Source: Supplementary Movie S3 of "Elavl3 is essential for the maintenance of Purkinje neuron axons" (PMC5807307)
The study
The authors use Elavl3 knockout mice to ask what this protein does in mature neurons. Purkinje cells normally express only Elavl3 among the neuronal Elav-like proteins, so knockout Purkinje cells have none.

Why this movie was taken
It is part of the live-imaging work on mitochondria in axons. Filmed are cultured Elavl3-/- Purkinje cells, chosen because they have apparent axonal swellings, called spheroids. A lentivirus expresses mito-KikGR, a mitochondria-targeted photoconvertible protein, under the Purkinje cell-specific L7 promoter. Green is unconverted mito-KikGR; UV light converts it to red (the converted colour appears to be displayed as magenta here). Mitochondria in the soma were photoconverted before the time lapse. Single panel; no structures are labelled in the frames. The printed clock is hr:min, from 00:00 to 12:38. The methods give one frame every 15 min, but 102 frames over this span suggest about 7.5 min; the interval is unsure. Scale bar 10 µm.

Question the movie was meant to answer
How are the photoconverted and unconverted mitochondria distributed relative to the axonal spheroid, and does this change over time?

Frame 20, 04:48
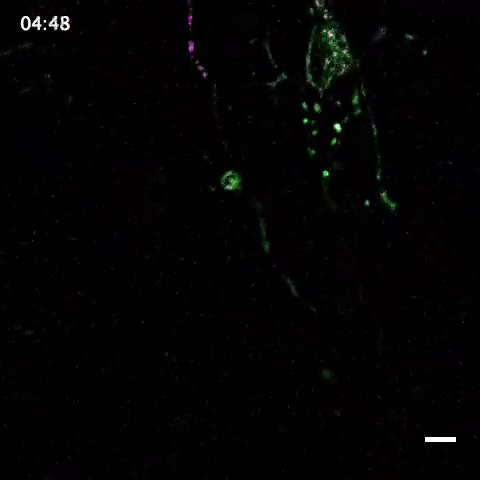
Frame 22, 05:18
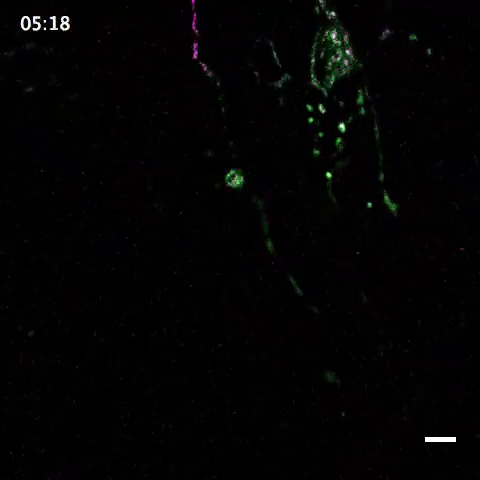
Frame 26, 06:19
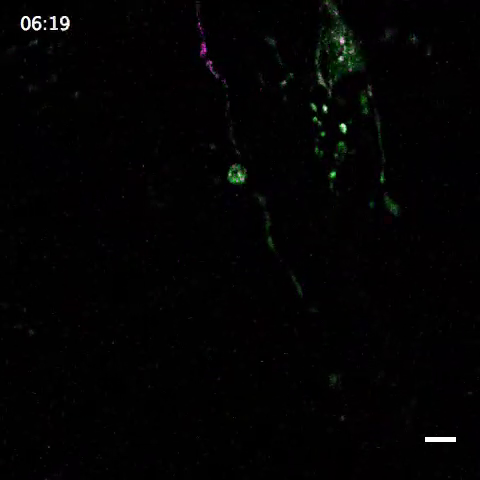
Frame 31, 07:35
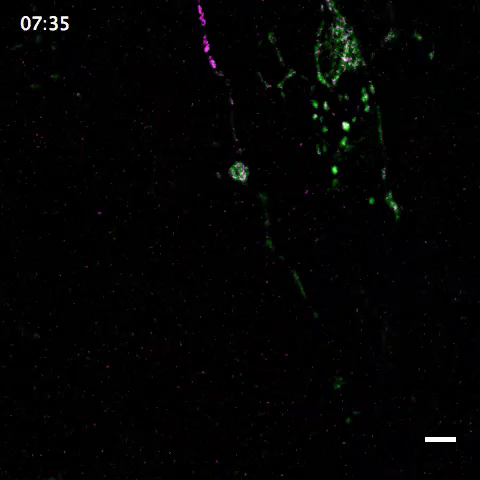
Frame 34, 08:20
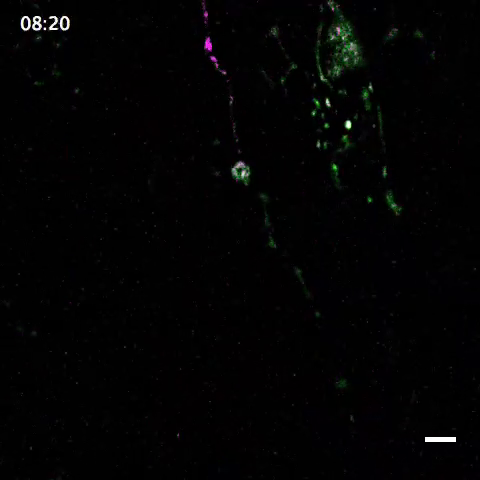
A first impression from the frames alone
A distal mitochondrial patch slowly moves away from the spheroid, possibly at an advancing axon tip or in a stretching axon. Seen: the notes do not discuss this patch. It is present in both composite frames at 00:00 and 12:38 and in those between. By eye against the scale bar, it lies about 70 µm from the spheroid until 04:48, about 75 µm at 06:19-07:35, about 80 µm at 09:36 and about 83 µm by 12:38. Meanwhile the spheroid keeps nearly the same distance from the soma, and the nearest distal stretch still ends about 26 µm from the spheroid, so uniform stage drift does not explain it. A tiny unconverted speck recurs beyond it from about 06:19. Established: growing axon tips contain mitochondria, and docked mitochondria can be carried along when the shaft lengthens or is towed. Inference: the patch may mark a slowly advancing tip, or the axon beyond the nearest stretch may be lengthening while the spheroid stays fixed. Distal growth would then continue past a site with poor mitochondrial passage. It could instead belong to another cell, or the culture may deform unevenly.

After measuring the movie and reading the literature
Distal mitochondria separate from swelling; growth unproven
In one cell, a faint cluster of mitochondria ends up about 12 µm farther from the axonal swelling, but the swelling, the cluster and other landmarks all shift unevenly and the cluster is not shown to lie on that axon, so growth is not demonstrated.

What cannot be tested comes first. The movie has only a mitochondrial label, no landmark proven fixed to the dish and no wild-type counterpart. It cannot show whether the patch lies on the spheroid's axon, or whether the axon's path grew. Everything below concerns one patch in one cell.

The separation is real. The patch stays near 70 µm from the spheroid for about five hours, then reaches 82 µm, a gain of 11.5 µm against 0.3 µm jitter. A second tracker gives 11.4 µm.

The growth reading used a faulty reference. The soma in view belongs to a neighbour; Fig. 3D shows the spheroid's own converted soma above the crop. By eye, the printed panels put the spheroid about 7 µm closer to that soma after 12 h. In the movie the spheroid moves up the frame while the patch ends displaced 13 µm sideways, after first moving up with the axon and then returning. How much of the widening belongs to each depends on the reference: the patch's axial share is about 3 µm against lower-left specks, 5.6 µm raw, and 11.9 µm against the neighbour's lower tip. So the widening cannot be assigned to an advancing patch, nor wholly to a retreating spheroid.

The field does deform, but not simply. Of 19 pairs of landmarks off this axon, 9 lengthen and 10 shorten. Only 2 gain as much as the spheroid-patch pair, and all 9 involve the lower-left specks. A global affine model also fails to predict the patch. These results weaken plain culture deformation and require local movement, so I lowered its probability to about 60%.

Two observations weigh against a growing tip. A speck lies 11-13 µm beyond the patch, keeping its spacing while swinging around it, and it is clear by frame 13, before the reader's 06:19. The patch also goes backward in the first five hours. In favour of advance, its later axial movement is 7-10 µm. Membership of the axon remains open: the patch starts about 17 µm off the line of the last near stretch and ends 5 µm off, with no detectable bridge. Stretching of the same axon is possible, as successive chords lengthen by 12% and 18%, but straightening would look the same.

Slow movement of docked mitochondria with the axon shaft is known, at 2-3 µm/h in Drosophila neurons and faster in chick. The source passages and Fig. 3 do not report this displacement, and the supplement contains no other view. The other movies show mice. What remains is a small caution: this spheroid is not a safe fixed point.

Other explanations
1. Patch belongs to another process (about 40%; compatible with the best explanation). For: it begins about 17 µm to one side of the direction of the last near stretch and remains about 5 µm off; motion-compensated averaging finds no bridge (centre 0.9-1.1, flank 1.0-1.1); neighbouring cells are labelled. Against: alignment improves with time; mitochondria-only labelling leaves normal gaps.
2. Same axon stretched between spheroid and a distal attachment, carrying docked mitochondria (about 40%; overlaps with the best explanation). For: +12% and +18% in successive chords, few off-axon pairs lengthen so much. Against: straightening of a bent path would also lengthen chords; continuity not shown.
3. Growth-cone advance (about 8%). For: after 5 h axial motion is 7.3 µm in the speck frame and 9.7 µm in the raw frame; whole-film axial motion is positive in every reference tried (+2.6 to +16.0 µm). Against: first 5 h go backward (-3.9 µm raw); large lateral part in most references; a speck lies beyond at near-constant spacing; no membrane label.
4. Active mitochondrial transport (under 5%). Against: about 2 µm/h versus the paper's 0.26 µm/s, and the cluster stays intact.
5. Uniform drift: excluded, landmarks move differently. Tracking noise: excluded by jitter of 0.3 µm and agreement of two trackers.

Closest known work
Nearest opened: PMC3823856 (keyword passages). Docked mitochondria are used as markers of axon shaft motion in Drosophila neurons, 2-3 µm/h on poly-ornithine; axonal elongation and stretching are given as 1-50 µm/h. Same: slow motion of mitochondrial marks at a similar rate. Differs: identified growing axons with visible ends.
PMC5544698 (keyword passages): bulk forward movement of docked mitochondria in chick neurites growing at 24 ± 5 µm/h; some retract at -6 µm/h. Differs: about ten times faster, growth cone visible.
PMC6751374 (not opened; abstract opening): mitochondria in zebrafish growth cones.
PMC2729392 (not opened; abstract opening): Purkinje axon growth modes in culture.
PMC5807307, source: same cell, movement not reported.
Left as new: only an unreported separation in one Elavl3-/- cell; no new principle is shown.

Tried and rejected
Uniform drift. Single global affine deformation (fails for the patch). My own first statement that much of the widening is the spheroid moving back: withdrawn, because the split varies with the reference. My statement that unrelated landmarks generally separate nearly as much: narrowed, only pairs with the bottom-left specks do. A bridge between near stretch and patch: none found, while the same averages show the stretch, patch and speck. Converted signal reaching the patch: red-only half 0.7-1.8 versus local background 0.7-1.3, no rise. Block matching on empty background correlates at 0.15-0.72 versus 0.81-0.92 for the patch. A check printed nothing and was rerun as a check.

